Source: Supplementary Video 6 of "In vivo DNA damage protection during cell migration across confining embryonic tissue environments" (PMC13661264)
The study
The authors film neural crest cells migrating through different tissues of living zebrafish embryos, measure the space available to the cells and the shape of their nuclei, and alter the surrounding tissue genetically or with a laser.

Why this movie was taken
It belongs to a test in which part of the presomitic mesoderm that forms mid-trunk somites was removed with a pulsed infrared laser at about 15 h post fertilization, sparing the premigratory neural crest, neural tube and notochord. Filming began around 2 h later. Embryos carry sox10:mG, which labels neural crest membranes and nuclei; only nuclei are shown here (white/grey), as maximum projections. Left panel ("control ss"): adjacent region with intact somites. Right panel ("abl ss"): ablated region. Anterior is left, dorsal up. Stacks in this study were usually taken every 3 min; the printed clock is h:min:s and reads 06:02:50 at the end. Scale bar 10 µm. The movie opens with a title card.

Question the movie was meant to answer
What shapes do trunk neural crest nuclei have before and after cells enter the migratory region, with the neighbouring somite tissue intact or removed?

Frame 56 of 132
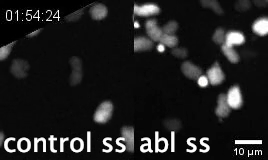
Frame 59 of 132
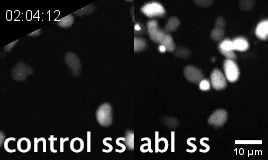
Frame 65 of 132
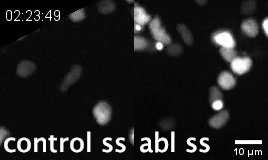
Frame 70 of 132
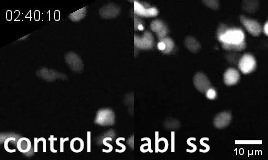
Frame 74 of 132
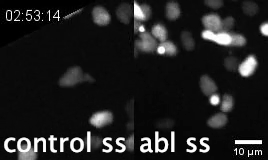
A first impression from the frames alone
Different nuclei seem to be waisted at nearly the same tissue site over about 3 h. Seen: the second nucleus is waisted at about frames 54-56 and a dumbbell at 60-64, neighbours are notched near there at 72 and 87, and a dumbbell appears close by at 113-114, all within roughly one nuclear length by eye. Inference: a fixed bottleneck, such as a somite bulge, matrix strand or unlabelled cell, may indent successive nuclei. A waist that stays put in the tissue would favour an external constriction over a contractile ring carried by each cell.

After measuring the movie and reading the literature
Nuclei pinch repeatedly, not at one bottleneck
In one zebrafish embryo, two neural crest nuclei that lingered beside an intact somite were pinched several times within a small area, but the pinches were no more clustered than chance and most moved with the nucleus, so a shared fixed bottleneck is not shown.

Trunk neural crest cells squeeze between somite and neural tube, and their nuclei become dumbbells. The first reader proposed that different nuclei are pinched at one tissue site, as by a fixed bottleneck.

The tests go against that. Scoring every waist after frame 54 gives six events, and they are no closer together than expected from where the nuclei spent their time (P=0.44). Six events is few, and two pairs do lie close (0.1 and 3.9 um), but the closest pair is probably the same nucleus twice. The decisive test, registration to the somite or notochord, cannot be run, because this movie shows only nuclei.

What is seen is simpler. The dumbbells are real: at frames 60-64 a neck about 2 um wide joins two lobes. Frames 60-64 and 114 are 8.7 um apart, about one nuclear length, as reported. But only two dim nuclei are involved. They hover here for hours, and their identities blur when they touch at 72-74. The frame 72 and 87 notches are bends or touching nuclei.

A neck held by the tissue should stay still while the nucleus moves. Frames 96-99 do this: the neck stays within 2 px, the centroid moves 12 px and the lobes swap size. However, of five informative events in two movies, only this one is stationary (slope -0.12). The others have slopes 0.45, 0.72, 1.29 and 1.30, and the 68-71 neck also moved. The best posterior case, one nucleus pouring through a slowly shifting neck, looked stiller by hand (0.32) than when scored automatically, and tissue drift there is uncertain.

One feature remains odd. In frames 60-104 the nuclei trace a ring around an empty spot, with the concave side facing it in 46 of 50 bent outlines. It beats a whole-region shape-flip null for that window (0 of 100), but the window was chosen after looking, the barrier nearly vanishes for frames 40-114, a nucleus enters the spot from about 108, and none of four other regions shows one. It is a lead in one embryo; an unlabelled obstacle there is untested.

The source paper already reports multiple deformation events per cell and attributes them to somite confinement. Cultured nuclei indenting at fixed posts (PMC9376816) is the nearest mechanism, but no post is visible here. The reasonable reading is repeated deformation of lingering nuclei at varying places. Overlaying membrane and dextran on these positions would settle the rest.

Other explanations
1. One fixed bottleneck indenting successive nuclei (0.1). For: two close pairs of events. Against: P=0.44 and the slopes above; the closest pair is probably one nucleus.
2. Several local obstacles, including an unlabelled body or closed gap at (64,66) (0.2). For: 96-99 still neck, 46 of 50 concavities facing the spot, P<0.01 for the chosen window. Against: window and spot picked after looking, spot entered from frame 108, barrier nearly vanishes for frames 40-114, no such spot in the other 4 regions tested (P=0.1 to 1).
3. Cell-carried contractile ring (0.2). For: slopes 0.72, 1.29, 1.30 and the moving 68-71 neck. Against: slope -0.12 in 96-99 with lobe exchange. Myosin not imaged; slopes above 1 may be jumps between different necks, and frame 91 may be two touching nuclei.
4. Overlap in projection or drift (0.1 as the main cause). Overlap explains 72-74. No common motion of the two panels. Posterior drift estimate was about 7 px in x over frames 74-95, from a channel that also contains cells, so that slope is not drift-proof.
These are not mutually exclusive.

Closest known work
PMC13661264 (source, opened): same cells and movie; repeated nuclear deformation from somite confinement is its result. Left over: positions of the waists, which turn out unclustered.
PMC9376816 (opened, passages): cultured nuclei form transient local invaginations at fixed microposts; same kind of local indentation, but posts are visible and in vitro, whereas no obstacle is seen here.
PMC10617605, PMC8177636, PMC11338266 (abstracts only): nuclei in known constrictions, in C. elegans P cells, by modelling and in hydrogel channels.

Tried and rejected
Principal-axis width profiles missed curved nuclei, replaced by a distance-transform neck finder. First void test searched the wrong window and gave no effect; corrected local test, then a whole-region test in five regions: main control 60-104 P<0.01; ablated P=0.44; posterior P=1.0, 0.10, 0.33 in three time windows; mid left P=1.0; mid right P=0.42, although its barrier (6.76) is larger than the main one (2.84). My earlier claim of generally still necks was dropped after all events were scored. Ablated-side necks (9 in 128 outlines vs 23 in 223) partly reflect overlapping nuclei; the one 4-frame event there moved with the nucleus (slope 0.90, travel 2.7 px), so it is no clean negative control.

